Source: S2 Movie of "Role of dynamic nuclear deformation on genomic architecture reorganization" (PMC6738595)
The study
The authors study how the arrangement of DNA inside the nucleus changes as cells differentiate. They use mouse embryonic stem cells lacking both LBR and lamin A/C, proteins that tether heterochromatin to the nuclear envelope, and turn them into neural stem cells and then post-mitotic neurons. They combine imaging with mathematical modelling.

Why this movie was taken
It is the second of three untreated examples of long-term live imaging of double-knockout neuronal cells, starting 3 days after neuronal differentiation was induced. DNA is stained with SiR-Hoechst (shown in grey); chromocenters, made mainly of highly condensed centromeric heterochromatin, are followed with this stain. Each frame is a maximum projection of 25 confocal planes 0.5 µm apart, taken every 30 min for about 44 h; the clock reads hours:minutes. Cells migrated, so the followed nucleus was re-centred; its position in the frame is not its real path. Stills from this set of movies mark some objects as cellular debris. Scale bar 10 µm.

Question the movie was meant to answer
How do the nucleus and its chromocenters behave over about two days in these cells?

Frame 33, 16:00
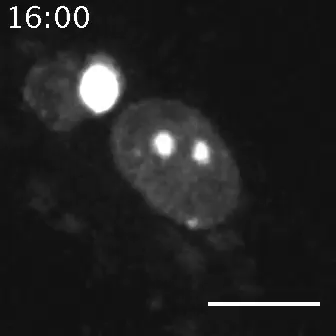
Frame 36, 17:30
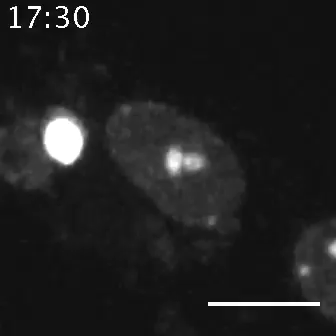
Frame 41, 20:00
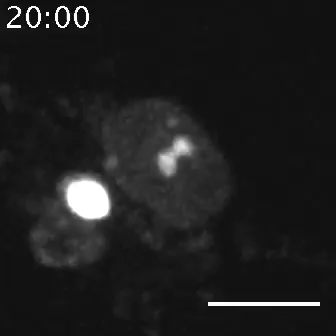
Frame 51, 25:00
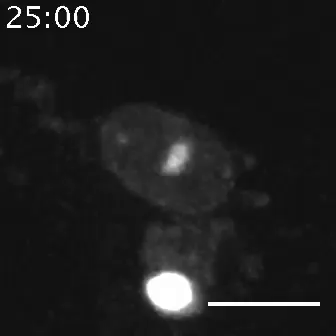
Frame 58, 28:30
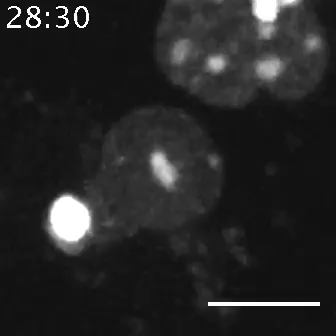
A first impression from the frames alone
The touching pair forms a dumbbell that is drawn out to nearly 5 µm without breaking, then becomes a filled bar. Seen: two lobes touch at 18:30, stay lobed at 19:30 and 20:00, are a shorter bar at 21:00, and form a long dumbbell with a continuous bridge at 22:00. By 24:30-25:00 the body is an evenly stained bar. Earlier contacts, such as 17:30, came apart. Inference: contact seems to pass from reversible sticking to a bond that carries load. A simple low-viscosity droplet pair would be expected to fill its neck quickly, so the hours-long neck suggests very slow or gel-like merging. Stretching before filling could even mean that tension is part of the process. Projection and tilt could produce some of the length changes.

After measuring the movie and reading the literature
Paired DNA clusters stay joined and elongated
In two of three filmed neurons, two dense DNA clusters that had met and parted before came together and then stayed together, still elongated, until filming ended 25 to 28 hours later; there is no good sign that the pair was ever stretched.

The tests that would settle this, 3D length, dye exchange between the lobes and force on the neck, cannot be run on a projected movie. What follows is what the pixels allow.

Chromocenters are clumps of compact centromeric DNA. In this nucleus the two largest stayed 3.3-5.4 µm apart for hours, came to 1.7 µm at 17:30, and were 3.8 µm apart at 18:00. From 18:30 they were one body in all 51 remaining frames. In S3 the outlines merged and parted at three earlier times, then formed one body for all 57 last frames. Lasting pairing is thus seen in 2 of 3 nuclei; S1 was only viewed. Whether the earlier approaches were true contacts is unknown: at 17:30 the neck is weaker than blur alone would give.

The stretching claim is not confirmed. The dumbbell at 22:00 measures 4.2-4.3 µm and was as long at 19:00 and 20:30. Width barely changes as length changes (slope -0.05; -0.5 expected for a constant-volume squeeze), and the axis turns by a median of 27 degrees per frame, so tilt is the simpler cause. Against this, the result weakens to inconclusive when limited to eight frames, the neck narrows as length grows, and raw peak brightness gives no significant trend. Stretching is unneeded, not excluded.

A bridge beyond blur is clear in three of eight frames (19:00, 20:30, 22:00). After 22:00 the pair becomes shorter: spacing above 1.7 µm in six of eight frames before and none of 42 after, and aspect ratio falls from 2.1 to 1.5. S3 does not shorten (3.05 µm at contact, 3.0-3.4 µm at the end), so shortening is one of two. The late bar looks filled, but two abutting bodies blurred together would look the same, so mixing is not shown.

Seen: lasting pairing, an hours-long waist in one nucleus, and no rounding after 25-28 h in two. Untested: bond strength, gel-like state, tension. The authors' own simulation, without a gel, also keeps dumbbells for hours while the nucleus deforms.

The paper prints this nucleus in Fig 1F, with dumbbells at 20:00 and 22:00, to show clustering, and assumes fusion on contact. The nearest opened paper reports nucleoli that need hours to round, with a neck visible only for minutes; HP1-DNA condensates with long DNA also merge slowly. What is left as new is modest: elongated chromocenter pairs persisting for a day.

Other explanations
1. Real stretching of a load-bearing neck (about 25%): separation rises 1.49 -> 2.14 µm from 21:00 to 22:00 and neck width falls with length; against, no length beyond 19:00. 2. Two bodies held side by side without mixing (about 35%): late necks fit blur alone; against, falling aspect ratio in S2. 3. Two separate bodies overlapping in depth throughout (about 5%): against, 51 and 57 frames without parting. 4. Earlier 'touches' as overlap in depth, not reversible sticking: cannot tell; the 17:30 neck is below the blur control. 5. Gel-like arrest versus slow viscous drop: cannot tell; the paper's phase-field model, without a gel, also keeps dumbbells in a deforming nucleus for roughly 8 h (frames 300-401 of about 33 h). 6. SiR-Hoechst or light stiffening chromatin: untested.

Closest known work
Nearest opened: PMC6879204 (passages): human nucleoli merge over hours until round, with the neck discernible only for minutes. Same: slow coalescence inside the nucleus. Differs: chromocenters, a waist visible at times for about 4 h, and not round after 25-28 h. PMC6738595 (source, opened): same nucleus and dumbbell shown, shape not analysed. PMC7932698 (opened, passages): HP1alpha-DNA condensates in vitro merge >100 times more slowly with longer DNA, and DNA stays in separate territories >1 h; not living chromocenters. PMC7163299 (opened, passages): mouse heterochromatin foci resemble collapsed polymer globules; no fusion time course in passages found. PMC8557566 (opened, passages): review, solid-like chromatin in chromocenters. PMC8613291 and PMC8514506: not opened, abstracts only. Left as new: only the day-long persistence of the elongated pair in two nuclei.

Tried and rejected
'Nearly 5 µm': 4.2-4.3 µm, and not a maximum. Reversible contact at 17:30: neck below blur control, so contact is unproven. Shortening as a general feature: absent in S3. Nuclear area as driver of pair length: rho -0.03, but the mask sometimes included neighbours. Two-Gaussian separation is ill-defined at 23:00 and in the late bar. Neck and width tests were not run on S3 or S1. Viscosity not estimated: 30 min sampling, no 3D.

